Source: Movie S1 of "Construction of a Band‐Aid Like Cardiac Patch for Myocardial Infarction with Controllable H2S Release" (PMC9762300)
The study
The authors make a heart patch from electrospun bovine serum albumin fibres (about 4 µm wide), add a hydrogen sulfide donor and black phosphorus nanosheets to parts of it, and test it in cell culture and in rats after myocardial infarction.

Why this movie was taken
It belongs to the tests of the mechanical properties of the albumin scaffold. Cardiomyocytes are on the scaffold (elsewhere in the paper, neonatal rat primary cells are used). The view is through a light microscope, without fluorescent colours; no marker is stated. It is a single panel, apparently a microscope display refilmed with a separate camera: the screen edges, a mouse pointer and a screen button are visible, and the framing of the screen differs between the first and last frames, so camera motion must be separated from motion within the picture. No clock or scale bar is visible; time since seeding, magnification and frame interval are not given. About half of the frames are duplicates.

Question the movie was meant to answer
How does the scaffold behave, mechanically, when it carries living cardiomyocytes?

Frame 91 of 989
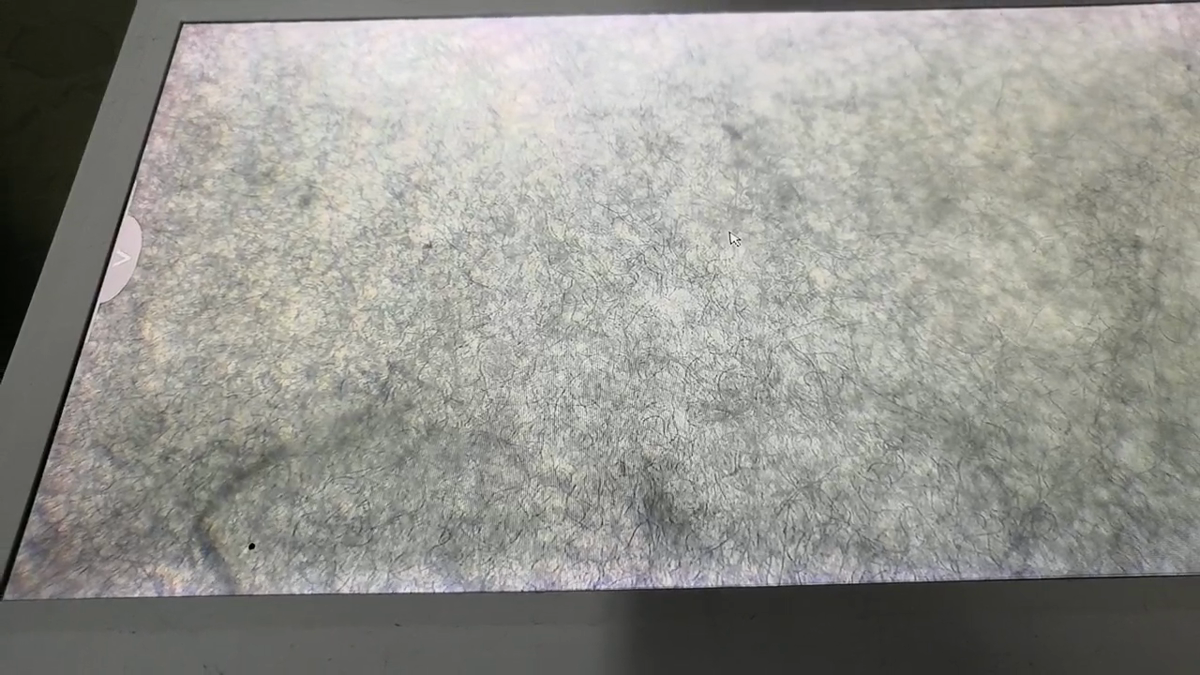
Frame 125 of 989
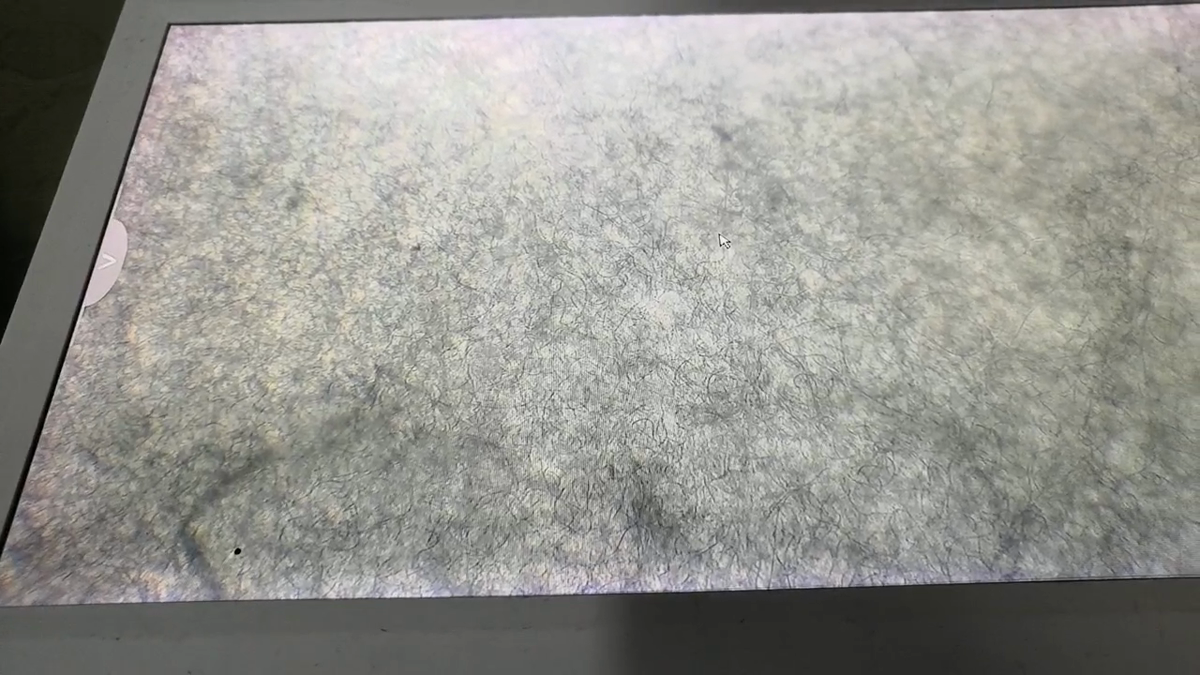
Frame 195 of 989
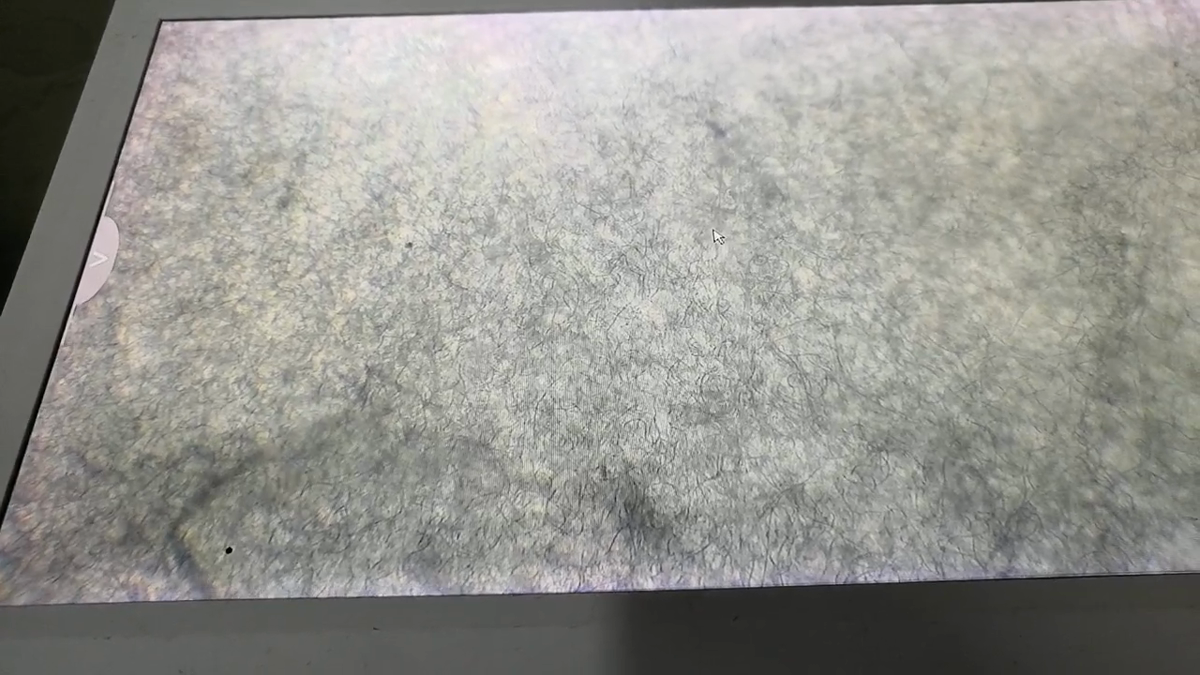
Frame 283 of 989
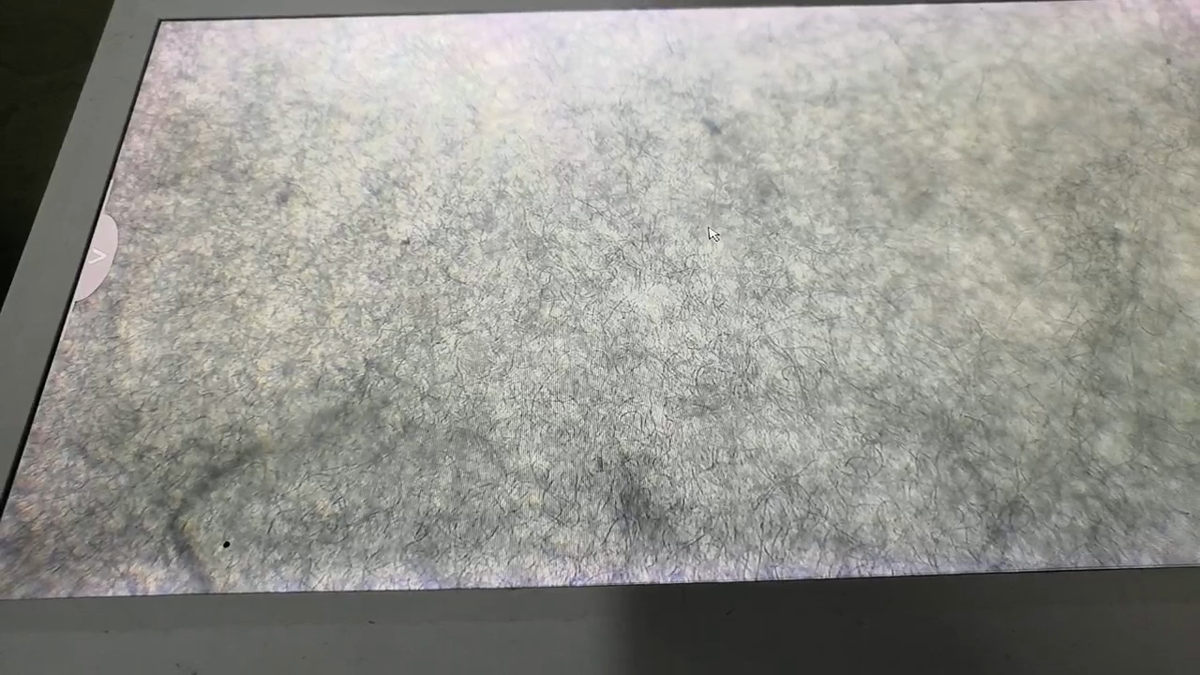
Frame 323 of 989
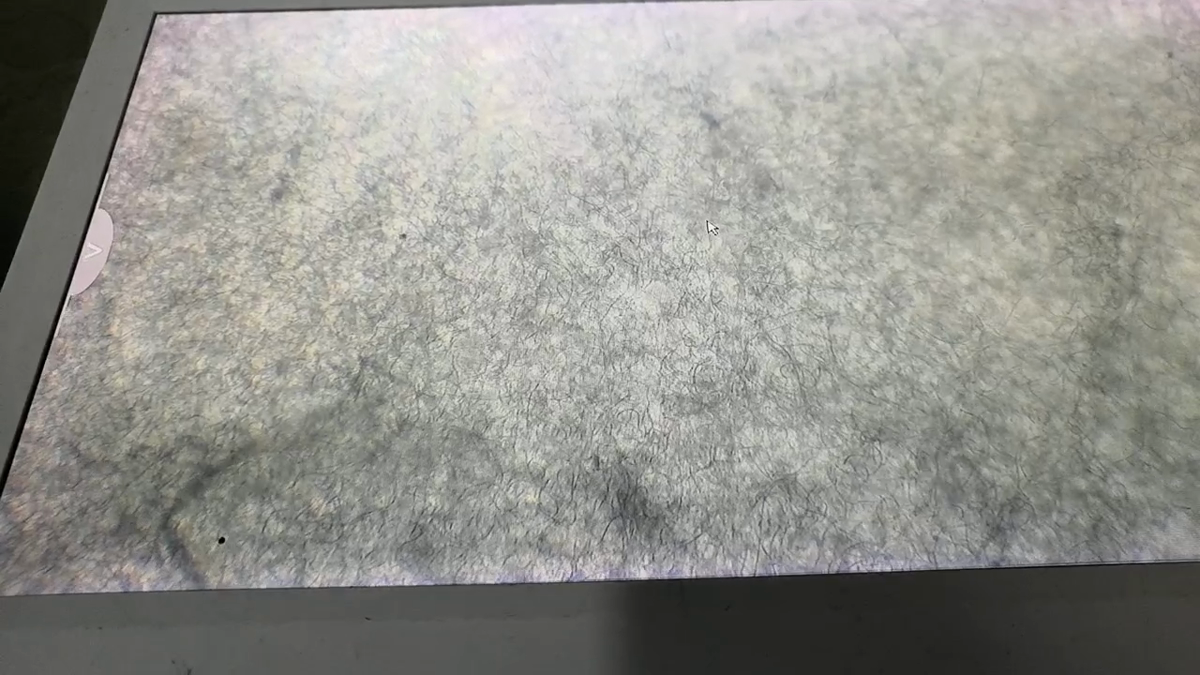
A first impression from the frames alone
Two early beats share nearly the same coupling and return intervals, and each follows a beat that ended a long pause. Seen: the early beats at about 191 and 620 come about 32 and 29 frames after the preceding onset, and the next beats follow after about 64 and 65 frames. The beats just before them (159 and 591) had ended gaps of about 98 and 216 frames. So the sequence long gap, beat, early beat, fixed return occurs twice. Known: near-fixed coupling after a pause is typical of triggered activity or re-entry, in which the previous beat causes the early one; a wholly independent second pacemaker would give variable coupling. Inference: the early beats may be triggered by the post-pause beat, which refines the notes' suggestion of a second pacemaker group. Against it: the beat at 907, after about 128 frames, was followed only after about 53. Two cases may be coincidence.

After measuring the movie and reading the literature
Early heartbeats after pauses on a fibre mat
In one short movie, heart cells on an albumin fibre mat beat together but irregularly, and after two of three long rests a second beat came early; this is too few cases to say that the first beat caused the second.

The movie shows a fibre mat tugged by heart cells, refilmed by hand from a monitor. After removing camera motion, the beats stand far above noise. The needed tests of cause (voltage, calcium, imposed pauses, a long record) cannot be run on it, so the causal question stays open.

Thirteen onsets were timed, giving intervals of 98.9, 31.5, 64.4, 65.1, 53.8, 216.0, 29.7, 65.2, 54.4, 39.6, 128.4 and 52.8 file frames. The first reader's sequence is real: twice a long rest, a beat, another about 30 frames later, then about 65. But the count is small. Two of three long gaps were followed by an early beat, against one of eight other intervals (Fisher P=0.15). The third gap led to an ordinary 52.8 frames, and the beat at 780 was early without a pause. Shuffling gives P=0.046 for both shortest intervals following gaps, or 0.083 with gap positions fixed, for a pattern picked after the fact. The 'fixed return' is simply an ordinary cycle, and two random couplings would agree this closely in 12% of draws.

Long and short intervals alternate overall (rho -0.76, 11 pairs), but without the three post-gap pairs the trend is not significant (rho -0.52, P=0.18). The data therefore do not separate a special post-pause effect from general irregularity.

All 13 beats move the measured field in a similar pattern. The early two are 7-8% weaker in mid-contraction, but not at the start, and they differ from each other later. Beat 620 began before full relaxation. In windows of all three long gaps, none of 182 local channels showed a beat-like movement above 5 sd, while real beats lit 20-34. This argues against a separate group beating within view, not against one outside it. Onset is nearly simultaneous at this sampling, so origin and re-entry cannot be judged.

Movie 2 shows beats every 26-44 frames without a pause, so it neither repeats nor refutes the finding.

The authors use the movie only to say that the scaffold suits contraction; I found no beat timing in the searched text, the supplement text, Figures 1 and 3, or Figures S7, S12 and S13. Pauses between bursts of faster beats on soft substrate are published (PMC4452796), as is wide interval fluctuation with long pauses (PMC9541716). What remains new is two post-pause doublets in one movie. My search was limited and one key paper could not be opened. I judge this a further case of known irregular automaticity.

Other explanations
(a) Early beat triggered by the post-pause beat (the reader's inference): about 12%. For: 2 of 3 gaps, couplings 1.8 frames apart, same movement pattern. Against: the third gap (128.4) gave 52.8; beat 780 was early with no pause; Fisher P=0.15. Membrane test not possible.
(b) Re-entry or echo: about 7%. For: similar couplings. Against: no distinct movement pattern. Onset spread is about 1-2 frames, so origin and direction are unresolved.
(c) Second pacemaker or parasystole: about 8%. For: coupling of 780 differs from the other two. Against: 0 of 182 channels beat alone in the gap windows; a common 31-frame clock gives vector strength 0.70 against a null 95% level of 0.71. A focus outside the view is not excluded.
(d) Coincidence of irregular intervals: about 13%. Coupling agreement alone P=0.12, rule P=0.15; against: shuffle P=0.046, chosen afterwards.
(e) Camera motion, duplicates or editing: below 1%; displacement is local, repeatable in pattern, and not explained by a homography.

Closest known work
Nearest: PMC4452796 (opened by keyword). Same: neonatal rat cells, contraction video, pauses (over 3 s) and 'occasional pauses between bursts of faster beats' on soft PDMS 1:20. Differs: passages read give no coupling or return interval after pauses. Left as new: two post-pause doublets on an albumin fibre mat, n=2.
PMC9541716 (opened by keyword and a 12,000-character section). Same: wide interval fluctuation, short-interval runs, long pauses. Differs: electrical, 15 min; longer intervals go with larger changes of activation pattern, explained by takeover of another pacemaker region; passages read do not treat early beats after pauses.
PMC5877903 (opened by keyword): simulated monolayers without re-entry; differs.
PMC21500 (bursting rotors): tried, not in the open collection; not compared.
PMC10196097 (search result only): short-long-short-short sequence in a patient; different system.

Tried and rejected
Raw frame differences: dominated by hand shake. A shared spatial pattern of the early beats: raw peak correlation 0.92, but residuals after the common pattern correlate only 0.05-0.20, against an all-pair 95% level of 0.13 to 0.25 depending on window (third window 0.20, limits 0.13 and 0.32 at 95 and 100%), so it is at most suggestive and not claimed. Fixed coupling as evidence of a trigger: P=0.12 by chance. 31-frame hidden clock: not significant. Local beats in gaps: none. Reduced amplitude as a clean property of early beats: only in one time window. Movie 2: no pause, not informative.

